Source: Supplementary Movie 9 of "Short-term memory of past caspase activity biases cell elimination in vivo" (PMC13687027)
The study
The authors use live imaging and optogenetics in the Drosophila pupal notum, a single-layer epithelium of the thorax, to study how caspase activity relates to a cell's death or survival. Dying cells leave the epithelium by extrusion, which is used as the sign of death.

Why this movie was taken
A pupa about 24 h after pupal formation carries scattered clones expressing optoDronc, a blue-light-activated Drosophila caspase-9, among wild-type cells. The notum received one mild blue-light pulse before filming. The view is the posterior region. Left: E-cad::mKate, cell contours (grey). Middle: mCD4::mIFP, membrane marker of the optoDronc clones (grey). Right: merge, contours magenta, clones green; red dots, added by the authors, mark dying cells scored from 1.5 h to 5 h after the pulse. The printed labels 'Wait' and 'Track deaths' indicate whether deaths are being scored. Local z-projections; printed clock in h:min, 00:05 to 05:00, about 5 min per frame. Anterior left, posterior right. Scale bar 30 µm.

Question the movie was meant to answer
In the hours after the pulse, how does cell death compare between clone cells and surrounding wild-type cells?

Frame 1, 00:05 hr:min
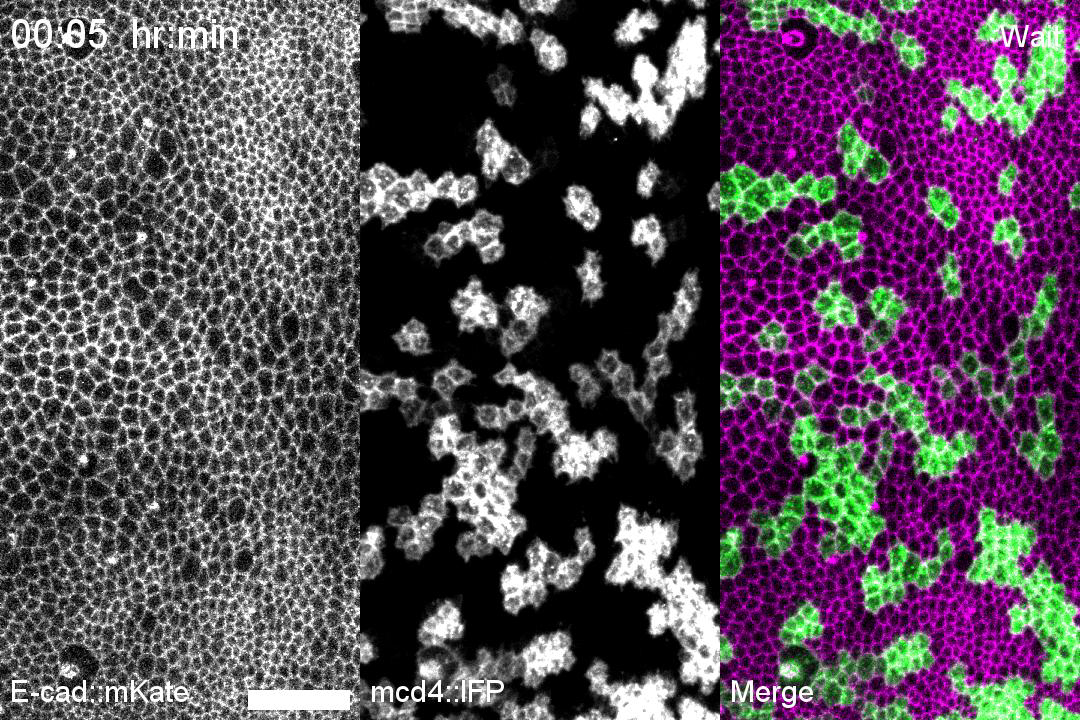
The pupal notum is a single-layer epithelium whose cells are held together by E-cadherin junctions near their apical surface. It normally sheds some cells without opening gaps: in this tissue, caspase activation typically precedes extrusion, in which a cell's apical surface shrinks while its neighbours stay attached and close over it. Dronc, the initiator caspase, switches on effector caspases that cleave many substrates, though cells can sometimes survive that activity. Here only the mCD4::mIFP-marked clones carry optoDronc, so the blue pulse should push them toward caspase activation, probably by clustering Dronc, while the wild-type cells between them receive the same light and serve as an internal control. The experiment asks whether a mild, transient push changes a cell's chance of dying over the next hours.

At five minutes the sheet is still intact. E-cadherin outlines run unbroken through clone and wild-type territory, and the clones, from small groups to patches of dozens of cells, remain cohesive, with no widespread apical collapse. Marker brightness differs between clones, so optoDronc dose may differ too, although mIFP does not measure it or caspase activity. Scoring is still on "Wait", so the absence of red dots does not yet mean the absence of death.

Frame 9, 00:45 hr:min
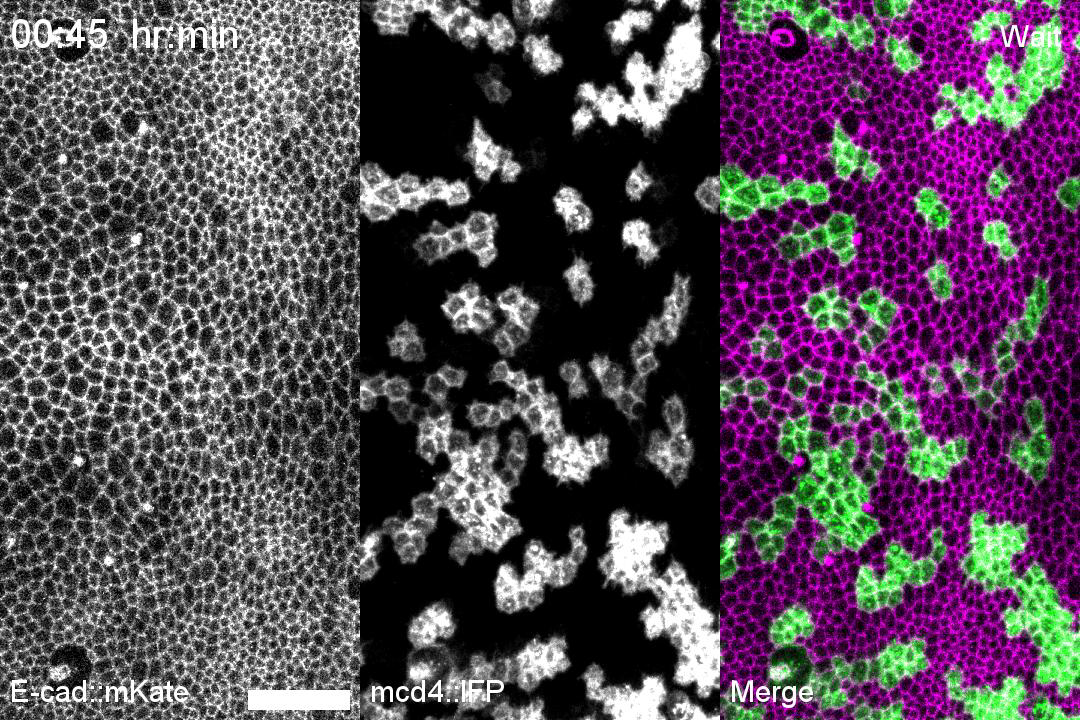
The clones come through the first 45 minutes essentially intact, so any caspase activity the pulse started has not yet become widespread extrusion. The same groups of marked cells can be followed throughout, and E-cadherin outlines stay continuous at clone borders. Dronc still has to activate effector caspases, which must cleave enough substrate before a cell loses its apical surface, so a delay is expected; cells may also be containing the signal through inhibitors such as Diap1.

The epithelium is still at work. Scattered cells, in clones and wild-type territory, become large and round, then give way to smaller outlines where they stood, most likely mitotic rounding and division. One such cell lies in a small anterior clone, suggesting that carrying optoDronc does not prevent cycling. The whole field also moves about 2 µm anteriorly, at much the same pace in its anterior and posterior parts, so this movement gives no sign of local compaction. Bright mIFP puncta inside some clone cells are probably endocytic membrane, not evidence of death.

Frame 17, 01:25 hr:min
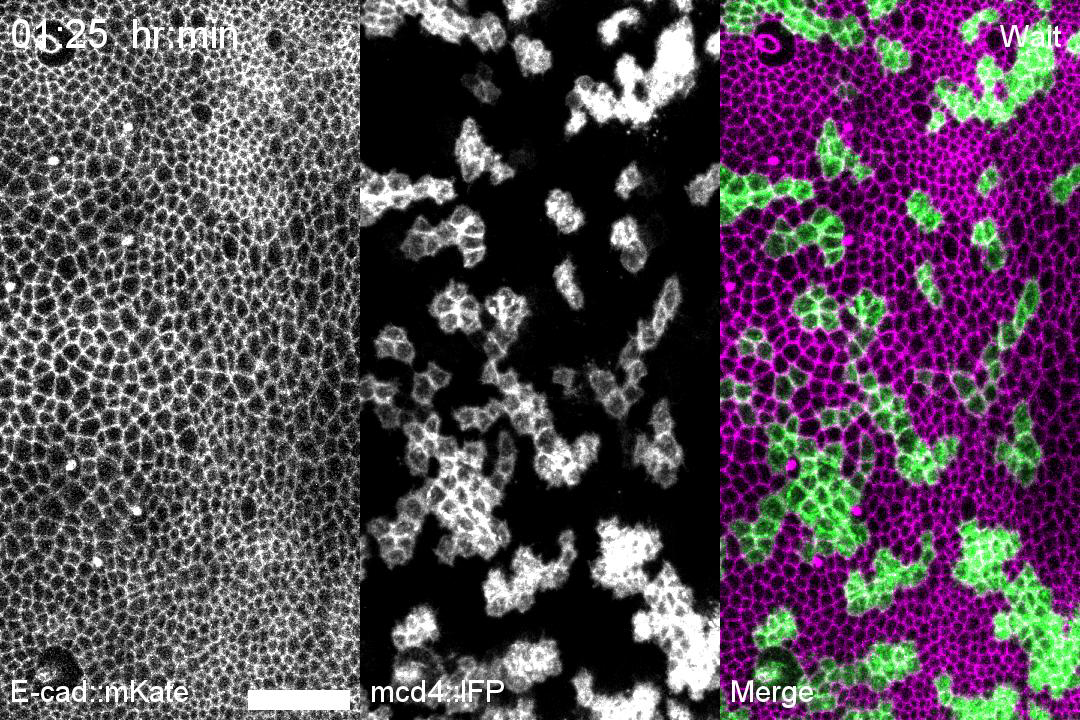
Most clone cells remain in place and are still dividing, but one has probably already been lost. A tiny posterior clone begins as a pair of cells; from about 01:00 one of them narrows to a bright star-shaped profile at 01:05–01:10 and by 01:25 only faint mIFP specks remain there, while its partner persists. E-cadherin outlines close over the site, as expected if the cell constricted apically and its neighbours sealed over it. This happens before scoring, so no dot marks it. mIFP specks also gather beside a bright lateral clone, probably fragments of lost cells, although a loss there is not resolved. No wave of collapse spreads through the large clones, so cells respond individually.

The mild Dronc push has not visibly stopped the cycle. In one small central clone, a cell swells and rounds up by about 01:10, then is replaced by smaller outlines by 01:25, most likely a division, and another is swelling in a small posterior clone. Wild-type cells show similar large, rounded profiles.

The field has moved about another 3 µm anteriorly, fairly evenly. Scoring has not begun, so the clone versus wild-type comparison remains open.

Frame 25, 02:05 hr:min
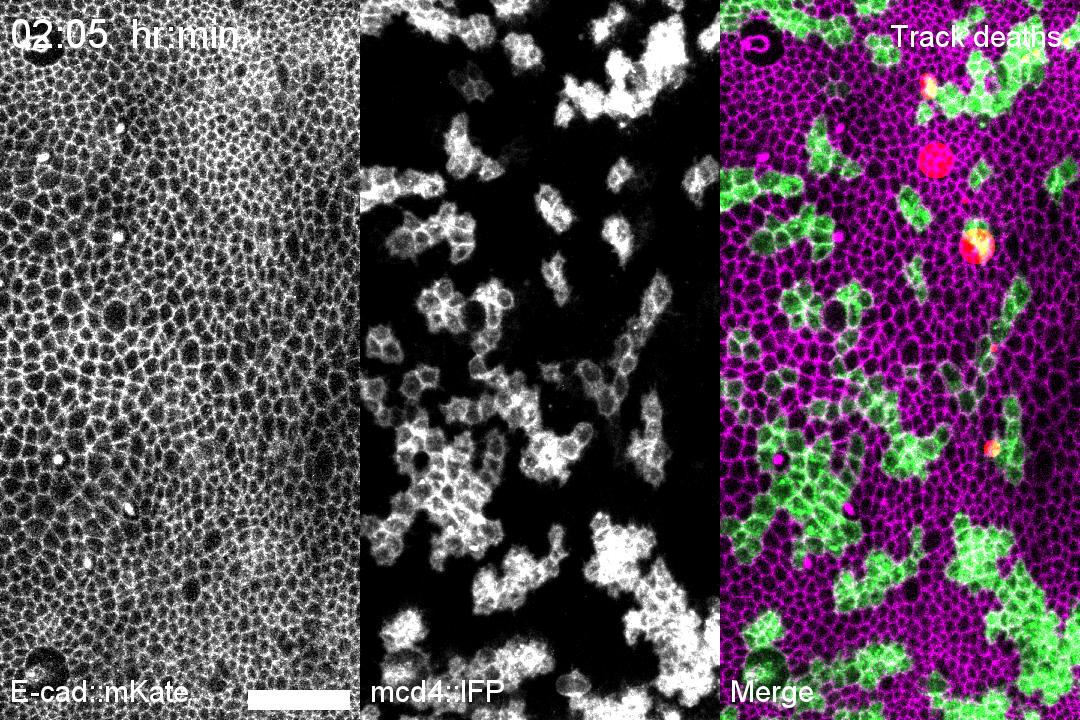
Individual cells have now begun to die, in both populations, while most of the optoDronc clone tissue persists. Scoring starts in this interval. The first red dots, from about 01:35, mark wild-type territory beside small clones, and another follows nearby. By 02:05 dots also overlap a small posterior clone and the edges of larger clones. In the small clone, the cell that was swelling at 01:25 splits around 01:35, and its offspring then narrow, with a dot over them by 02:05. Passing through mitosis therefore does not make these cells safe. Clones cover only about a third of the field, so the dots hint at a higher death rate in clones, but the counts are far too small to settle it.

All dots so far lie in the posterior half, where cells are smaller and more crowded, so local packing or pre-existing caspase signalling may set the background risk onto which optoDronc adds. E-cadherin outlines stay closed there, consistent with neighbours sealing over departing cells.

Another clone cell rounds up at the end of the central clone from about 01:50 and is two outlines by 02:05, most likely a division. In the tiny clone, the remaining cell is still present and carries no dot.

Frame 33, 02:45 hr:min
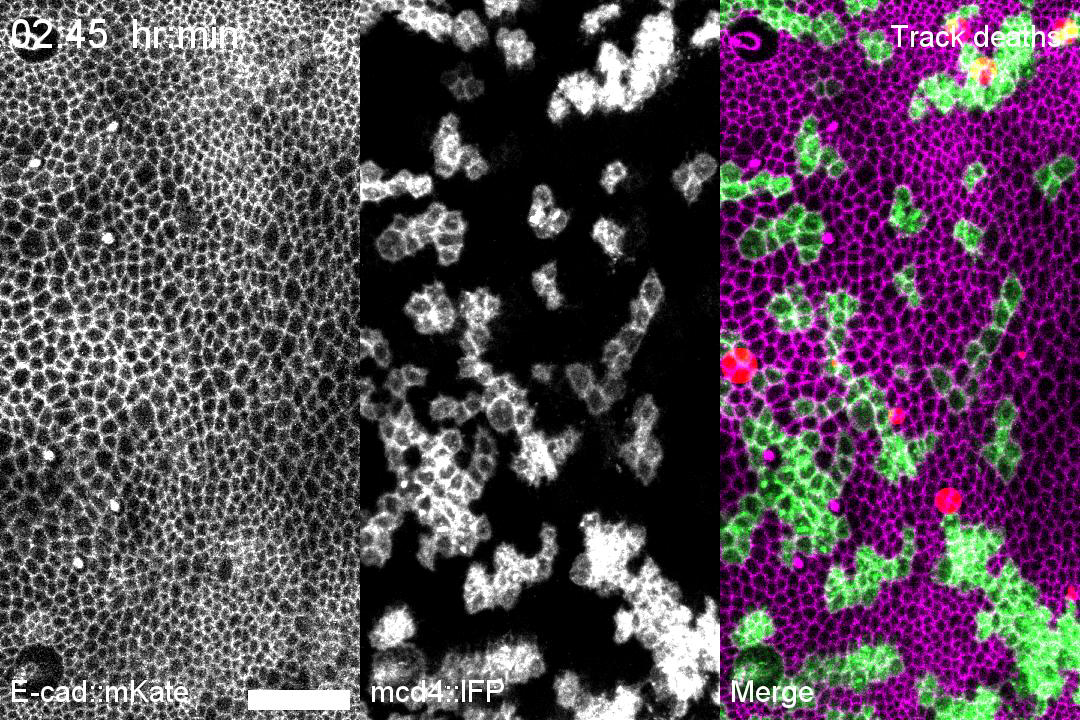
Death in the optoDronc clones rises sharply. Of roughly sixteen deaths marked between 02:10 and 02:45, about fourteen lie in clones, which cover only a third of the area. They fall in the elongated posterior clone, at the end of the central clone and along its length, and above all in the bright clone at the lateral edge, where close neighbours are marked within minutes of each other. Some border dots are hard to assign, but the clone excess is already strong.

In the small posterior clone that divided around 01:35, a second dot follows the first by about 02:25. Both marked cells, probably the two daughters, are gone by about 02:40, and mIFP specks remain under closed E-cadherin outlines, probably cell fragments. Another small posterior clone that carried a dot has also lost area. Each dot swells and fades over about the same half hour wherever it sits, so its duration is a marking convention and does not report how fast a cell leaves.

Wild-type cells die too: one at an anterior site, the first so far from the posterior zone, and another is being marked next to the large posterior clone. New rounded cells in the central and large clones suggest that other clone cells still enter mitosis.

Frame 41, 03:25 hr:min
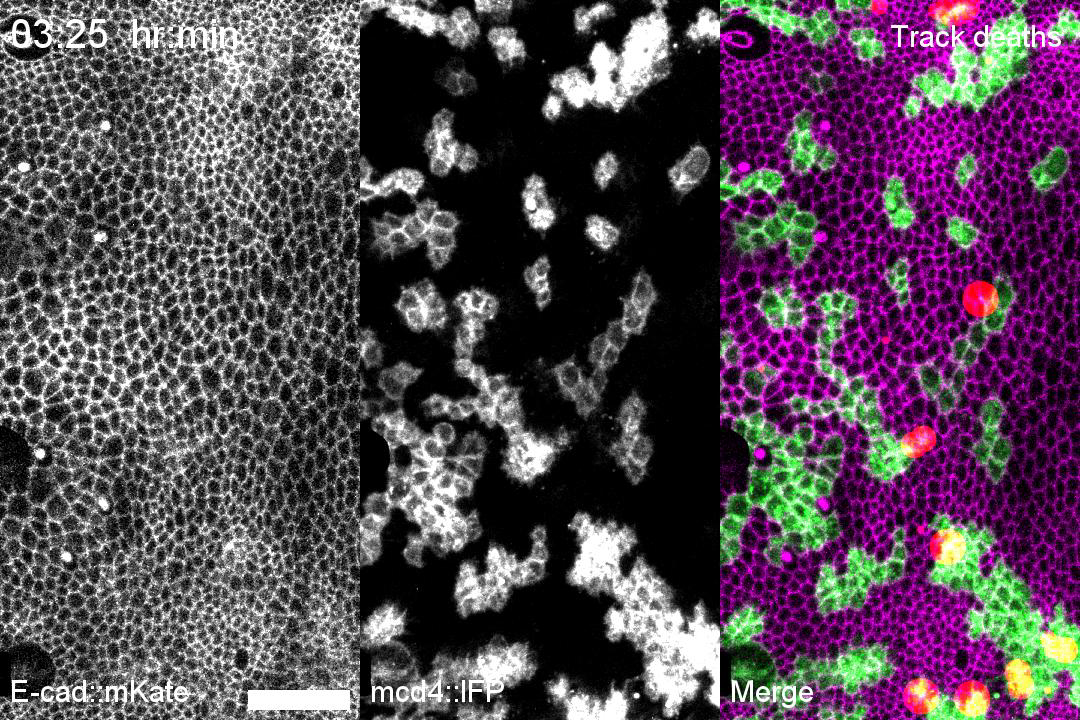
Cell loss is picking up in both populations. About thirteen clone deaths and eight wild-type deaths are marked in these 40 minutes, still a clear clone excess for a third of the area. Dots appear in the thin neck of the central clone, at its posterior end, inside the tip of the large posterior clone, and in several neighbouring places in the bright lateral clones. The arm of marked cells at the end of the central clone disappears under two dots while E-cadherin outlines stay closed, as expected if neighbours seal over extruding cells. This arm held the pair formed around 02:05, so sisters are probably lost together.

The tiny posterior clone now loses its last cell: marked from 02:50, it shrinks to a point by 03:10 and leaves only specks. A nearby wild-type cell is marked at the same time and others beside the elongated clone, so background death continues. Clone proximity might add to it, but this is not shown.

Risk is uneven among clones: the large, dimmer anterior clone stays free of dots, while bright posterior and lateral ones lose cells. Wild-type cells in the anterior region are rarely marked either, so regional sensitivity probably contributes, whatever the optoDronc dose. Most clone cells persist. One in a small posterior clone and one in the anterior arm of the elongated clone are enlarged, probably entering mitosis.

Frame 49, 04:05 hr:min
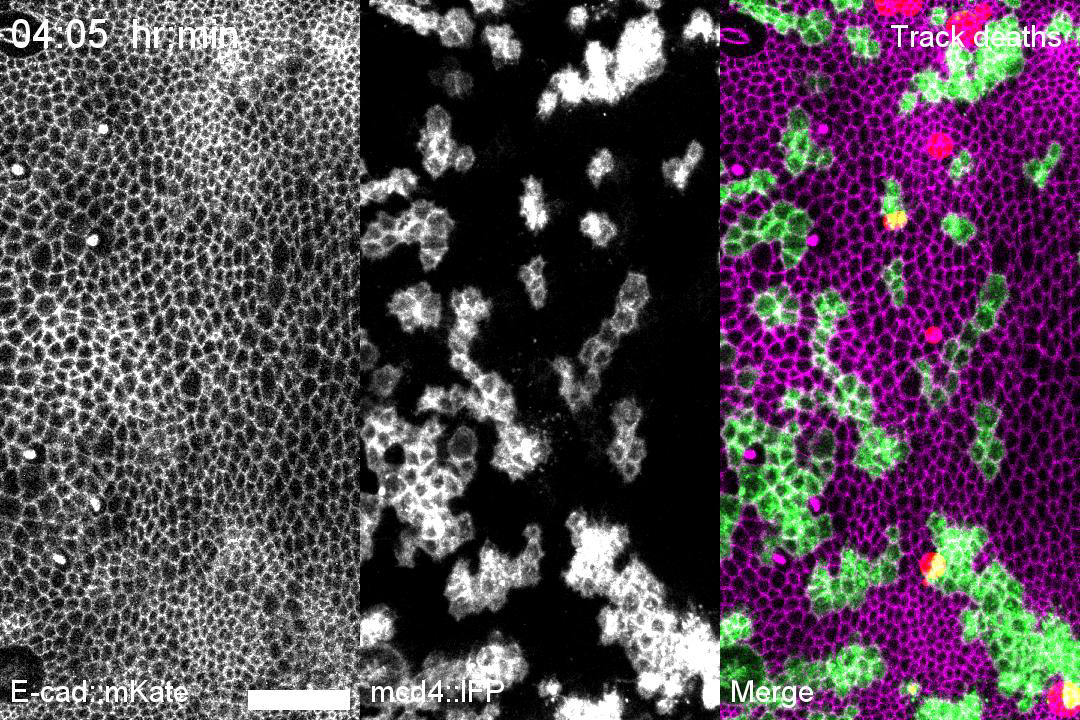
Cell loss continues, as single extrusions in most places but as runs of neighbours in the bright lateral clones, where several adjacent sites are marked within about 20 minutes. Nothing spreads on through the tissue, and the central optoDronc clone, hit earlier, is unmarked at 04:05. In a small, dim anterior clone one cell narrows to a star-shaped point by 03:40 and E-cadherin outlines meet over it, a nearly complete view of extrusion; its clone neighbour survives. Neither dim marker nor anterior position therefore fully protects a clone, although the large anterior clone beside it still carries no dots. Two adjacent cells of a small posterior clone are newly marked.

Wild-type cells are dying too: one next to the large posterior clone, one between the small posterior clones, and one between the central and elongated clones. The clone excess persists relative to area, but background death is substantial.

mIFP specks lie scattered where the central clone's marked arm disappeared, probably fragments of extruded cells. In the anterior arm of the elongated clone, a cell rounds up and splits around 03:40 into two daughters, which narrow and brighten by 04:05. The enlarged cell in the small posterior clone has also given way to a narrower, paired outline, and another rounds up in the large anterior clone, so many clone cells still proliferate.

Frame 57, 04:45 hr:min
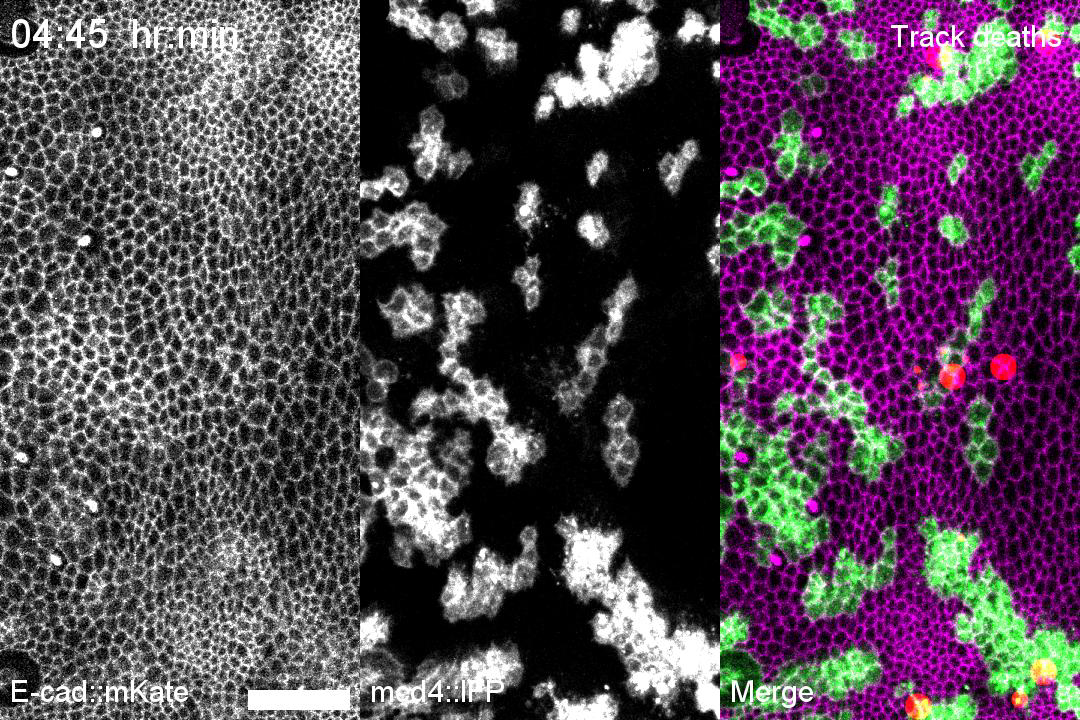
Two sister cells now die together in the elongated posterior optoDronc clone. They are the daughters of the division seen at its anterior arm around 03:40: both narrow, both are marked from 04:15, and by 04:40 both have broken into mIFP specks under closed E-cadherin outlines. Mitosis here did not mean survival. Sisters probably inherit similar amounts of optoDronc, inhibitors and caspase activity, none of which is measured. Dying cells are known to raise survival-promoting ERK signalling in their neighbours (PMC10323232); cells already committed at nearly the same time might escape it.

A further cell of this clone is marked by 04:40. This end of the clone lies near the probable dorsal midline, midway between the two large bristle cells, and most wild-type deaths of this interval fall along the same line, including one or two posterior to the elongated clone and one touching the central clone's neck. In this tissue, crowding makes elimination more frequent at the midline (PMC12992536), so position may add to the risk.

The bright lateral clones also lose cells, and specks now flank the small posterior clone marked at 04:05. The excess in clones relative to area persists. Most clone cells nevertheless survive. In the still-unmarked large anterior clone, smaller outlines replace the rounded cell, supporting division.

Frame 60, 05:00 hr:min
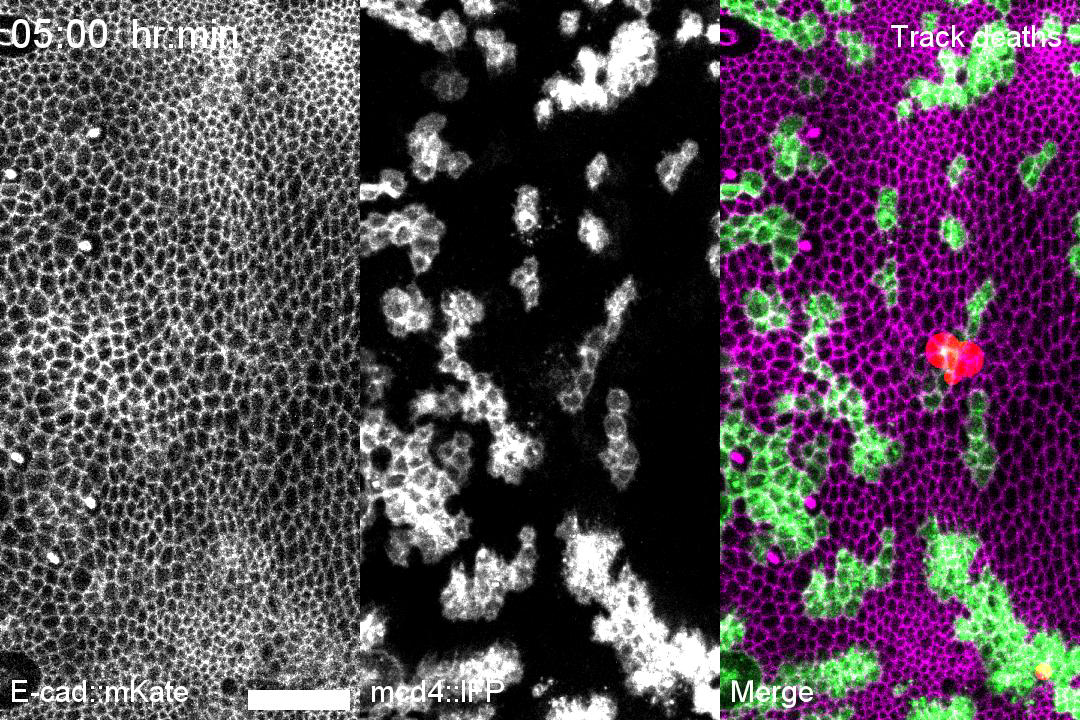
The last scored interval adds a second bout of closely spaced deaths in the elongated posterior optoDronc clone, again close to the probable midline. Two more dots join the one already there, so by 05:00 three neighbouring sites are marked in and against its middle. One of these cells has become narrow and bright, but the mIFP marker still spans much of this stretch, so the cells seem to be caught before complete loss, and their extrusion is not seen to finish. A shared Dronc dose, near-simultaneous commitment or the crowded position could explain the cluster, though none is measured. The marking of wild-type death posterior to this clone has ended, and the bright lateral clones keep only one fading dot.

Other clone cells still appear to divide: in the small posterior clone, a broad cell lengthens and is replaced by two stacked outlines. In a small anterior clone, another has rounded up.

By 5 h roughly 56 of 84 marked deaths lie in clones covering about a third of the area, a three- to fourfold higher rate than in wild-type tissue. Yet roughly seven clone cells in eight remain, in a closed epithelium. The mild pulse thus seems to raise death probability without dictating fate; caspase activity in survivors is not measured here.

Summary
The pupal notum removes cells without opening gaps: caspase activation leads to apical constriction, and E-cadherin-linked neighbours close over the extruding cell. Here only the marked clones carry optoDronc, so the blue pulse should push only them toward effector caspase activation.

Through about 01:25 the clones stay cohesive, with no wave of collapse, although one cell of a tiny two-cell posterior clone constricts and disappears before scoring; its partner dies around 03:05. Scoring begins around 01:35 and deaths continue to 05:00 in both populations. The clone share is highest early, about fourteen of sixteen deaths between 02:10 and 02:45, and then settles at roughly 60%. The central clone loses an arm around 03:25, the bright lateral clones lose runs of neighbours, and the elongated posterior clone loses neighbouring cells in two bouts from 04:15. mIFP specks, probably cell fragments, remain under closed junctions. Meanwhile rounded clone cells divide, but some daughters die soon after. Most clone cells remain at 05:00, so the pulse apparently raises the chance of death without dictating it, perhaps because inhibitors such as Diap1 contain much of the signal.

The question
Clone cells die more often than wild-type cells, although most survive to 5 h. Of roughly 84 marked deaths, about 56 lie in clones and 28 in wild-type tissue, while clones cover about a third of the field. The death rate per area is therefore three to four times higher in clones; by a rough cell count, about one clone cell in eight dies against one wild-type cell in forty.

The movie answers this well for direction and approximate size. Overlapping dots may hide a few deaths, border dots are hard to assign, and this is one pupa without a no-light or light-insensitive clone control. Wild-type death is expected here: in the same study's unstimulated notum, deaths also concentrate along the midline and at the posterior edge.

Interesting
Sister cells can die together. In the elongated clone, both daughters of a division around 03:40 are marked from 04:15 and lost; a small posterior clone loses probably both daughters of a division around 01:35, and the central clone's arm probably lost another such pair. Clone deaths also fall close together in space and time about twice as often as chance predicts, whereas wild-type deaths do not. I am confident of the first pair and of the clustering. Inherited optoDronc or caspase activity is a guess; a caspase sensor followed through lineages, comparing sisters with unrelated neighbours, would test it.

Position matters strongly. Nearly all deaths lie in the posterior half, for clone and wild-type cells alike, and the large anterior clone receives no dots. Many wild-type deaths, and both bouts in the elongated clone, lie near the probable midline, where crowding is known to promote elimination (PMC12992536). Marker brightness also varies with position, so dose could add to this. Tagged optoDronc, with clones matched for dose across regions, would separate them.

Some cells in optoDronc clones divide after the pulse. Sublethal caspase signalling may be compatible with cycling, or these cells may not have activated caspases when they divided. I am confident of the divisions, not of prior caspase activity. A caspase sensor plus a mitotic marker would tell whether daughters inherit a raised risk.

